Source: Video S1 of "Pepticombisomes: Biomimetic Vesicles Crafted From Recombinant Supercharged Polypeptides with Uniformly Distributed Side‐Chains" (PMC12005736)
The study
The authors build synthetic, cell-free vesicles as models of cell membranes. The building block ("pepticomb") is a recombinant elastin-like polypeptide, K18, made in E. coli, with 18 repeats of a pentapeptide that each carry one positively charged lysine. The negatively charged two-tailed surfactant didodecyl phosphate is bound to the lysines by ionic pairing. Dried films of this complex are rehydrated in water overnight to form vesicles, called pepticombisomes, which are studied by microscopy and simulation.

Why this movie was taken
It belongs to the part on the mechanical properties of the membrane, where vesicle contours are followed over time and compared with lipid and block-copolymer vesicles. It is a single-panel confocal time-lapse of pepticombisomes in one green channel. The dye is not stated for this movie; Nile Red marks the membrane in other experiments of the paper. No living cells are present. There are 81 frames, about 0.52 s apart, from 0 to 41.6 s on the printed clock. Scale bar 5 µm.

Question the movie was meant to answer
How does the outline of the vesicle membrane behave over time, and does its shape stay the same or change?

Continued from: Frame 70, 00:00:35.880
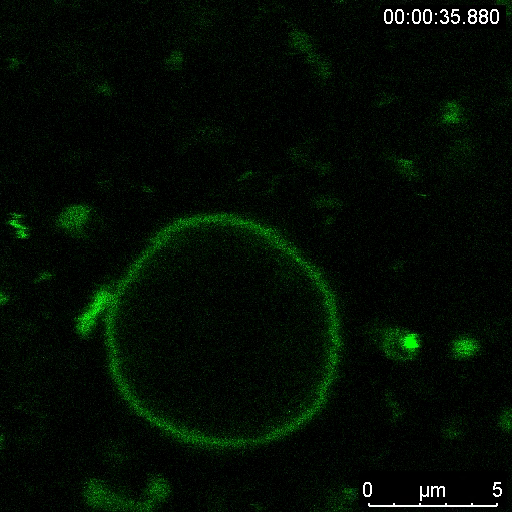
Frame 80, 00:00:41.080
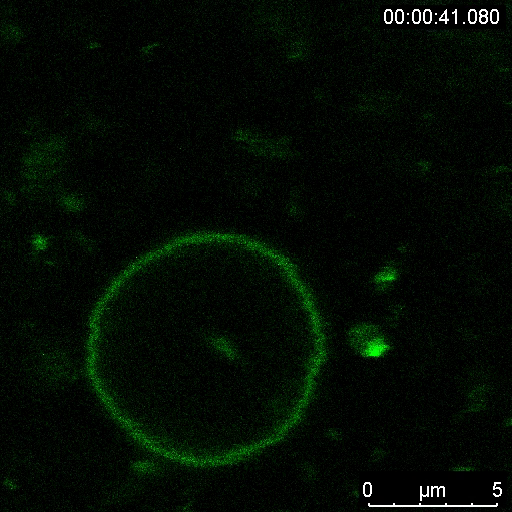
The membrane is still fluctuating near the end of the recording. At 36.92 s one lower flank draws into its sharpest corner of this interval, with a faint body at the tip. By 37.44 s the corner is gone, the body is separate and the section is flattened, so contact may have shaped the bend but left no lasting join. At 37.96 s the vesicle stretches along an oblique axis, and by 38.48 s that has relaxed. The section falls to about 8.1 µm at 40.04 and 40.56 s while the ring dims and broadens, then returns to about 8.7 µm at 41.08 s, which again suggests an off-equator cut rather than shrinkage.

The elongated body touches the wall in every frame from 36.40 to 37.44 s, turning from oblique to lying along it to end-on, and is clear of it at 37.96 s. This favours one turning object, held weakly or lingering by chance.

A small vesicle about 1.3 µm across meets the other flank at 37.96 and 38.48 s and then separates without visible fusion. Its bright patch moves round its rim from frame to frame and at 36.40 s bulges beyond the outline. This fits a dense lump of membrane complex on a vesicle tumbling by Brownian rotation better than a body loose in its lumen.

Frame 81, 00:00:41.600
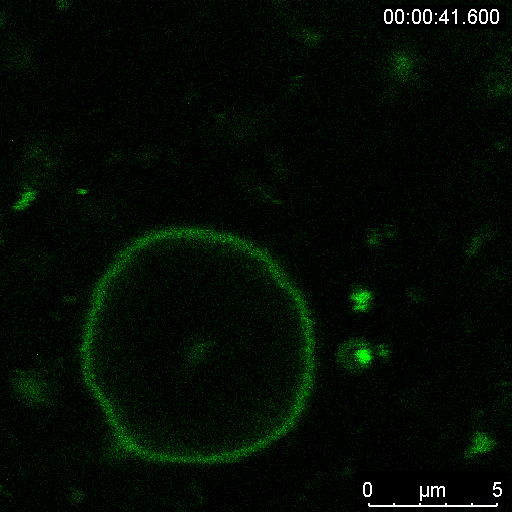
The membrane ends the recording still changing shape. In the last half second the small notch and the blunt point opposite it both relax, while a straight to slightly inward-bent stretch forms on one lower flank, ending in a blunt corner, and the opposite upper flank flattens. The section stays near 8.7 µm both ways. A faint body blurs into the outside of the new corner, so contact may help shape it, but no neighbour touches the flattened upper flank. Over the whole 41 seconds the vesicle stays closed, with no lasting crease, visible fusion or net swelling. Its wall strays from a circle by about 0.1 µm on average, yet the outlines average out to a circle, so it has no preferred distorted shape in this plane. This fits a soft, low-tension membrane undulating thermally, although scan distortion, contacts and slow frames prevent a stiffness estimate by eye.

The nearby small vesicle's bright patch now lies inside its outline rather than at its edge. A lump on the surface of a tumbling vesicle could still look like this when it turns toward or away from the viewer, though a dense body within the lumen is not excluded.

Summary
A pepticombisome is a closed membrane of K18 chains carrying didodecyl phosphate, whose paired alkyl tails probably cluster away from water. With no metabolism or cytoskeleton, the membrane can deform only through thermal energy, flow, contacts or osmotic imbalance. Here it undulates throughout, its wall straying from a circle by about 0.1 µm on average. The vesicle is stretched obliquely at 3.64 s, flattens at 11.96 s, lengthens at 12.48 s, widens at 14.04 s, lengthens again at 28.60 s and flattens at 32.76 s. Notches at 3.12 and 21.32 s disappear within about half a second. From about 22 to 27.5 s broad deformations are weaker while tight bends carry on; broad ones are back by 28.60 s, so any tightening was brief. After the first, probably off-equator slice, the section stays mostly between 8 and 9 µm and ends near 8.7 µm, without net swelling or shrinkage. Trapped bodies move through a fluid lumen, and outer bodies touch the wall without visible fusion. Thermal bending of a low-tension membrane with spare area fits best.

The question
The membrane does not hold one outline: its shape changes between nearly all frames while it stays closed and roughly the same size. The movie answers this part clearly. Outlines half a second apart are no more alike than outlines taken at random, although two halves of one frame agree closely, and together they average to a circle. The membrane therefore forgets its shape faster than the frames are taken, and has no fixed distorted form in this plane. The rapid reversal from 11.96 to 12.48 s is one example; it shows recovery, but the true relaxation time is too short to read here. The cause and softness are answered only partly. Drift during scanning, focus changes and neighbouring bodies distort some bends, and this movie has no lipid or block-copolymer vesicle for comparison. In related synthetic comb vesicles carrying the same surfactant, membranes fluctuated like soft DLPC liposomes, whereas block-copolymer vesicles hardly did (PMC9189634), which is compatible with what is seen here.

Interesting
1. Trapped bodies roam the lumen, sometimes moving 1.5–2 µm within about a second. From 9.36 to 11.96 s one moves about 1 µm per frame, roughly what a 1 µm sphere would do by diffusion in water. This suggests a watery interior rather than a gel of unassembled polypeptide. Yet from 31.72 to 35.36 s one or two bodies stay within about 1.6 µm of the same flank, so some may be slowed by, or stick weakly to, the inner wall. I am fairly confident the lumen is fluid, less so about its viscosity, because bodies leave focus and may be confused. Fast tracking of beads of known size would test it.

2. Outer bodies touch the wall repeatedly (13.00, 35.88, 37.96 s) without visible fusion. Many leave within about a second, but an elongated body stays in touch from 35.88 to 37.44 s while it turns. Residual charge or hydrated peptide at the surface might oppose lasting adhesion and fusion. Brief contact is likely in several cases, but the mechanism is a guess, and overlap in depth could mimic contact. Two-colour vesicles, varied salt and lipid-mixing assays would test it.

3. A small neighbouring vesicle carries a bright patch that moves round its rim from 35.36 s, bulges beyond the outline at 36.40 s and lies inside it at 41.60 s. A membrane lump on a tumbling vesicle fits better than a body loose in the lumen, but I cannot be sure; fast three-dimensional imaging with separate membrane and peptide labels could decide.

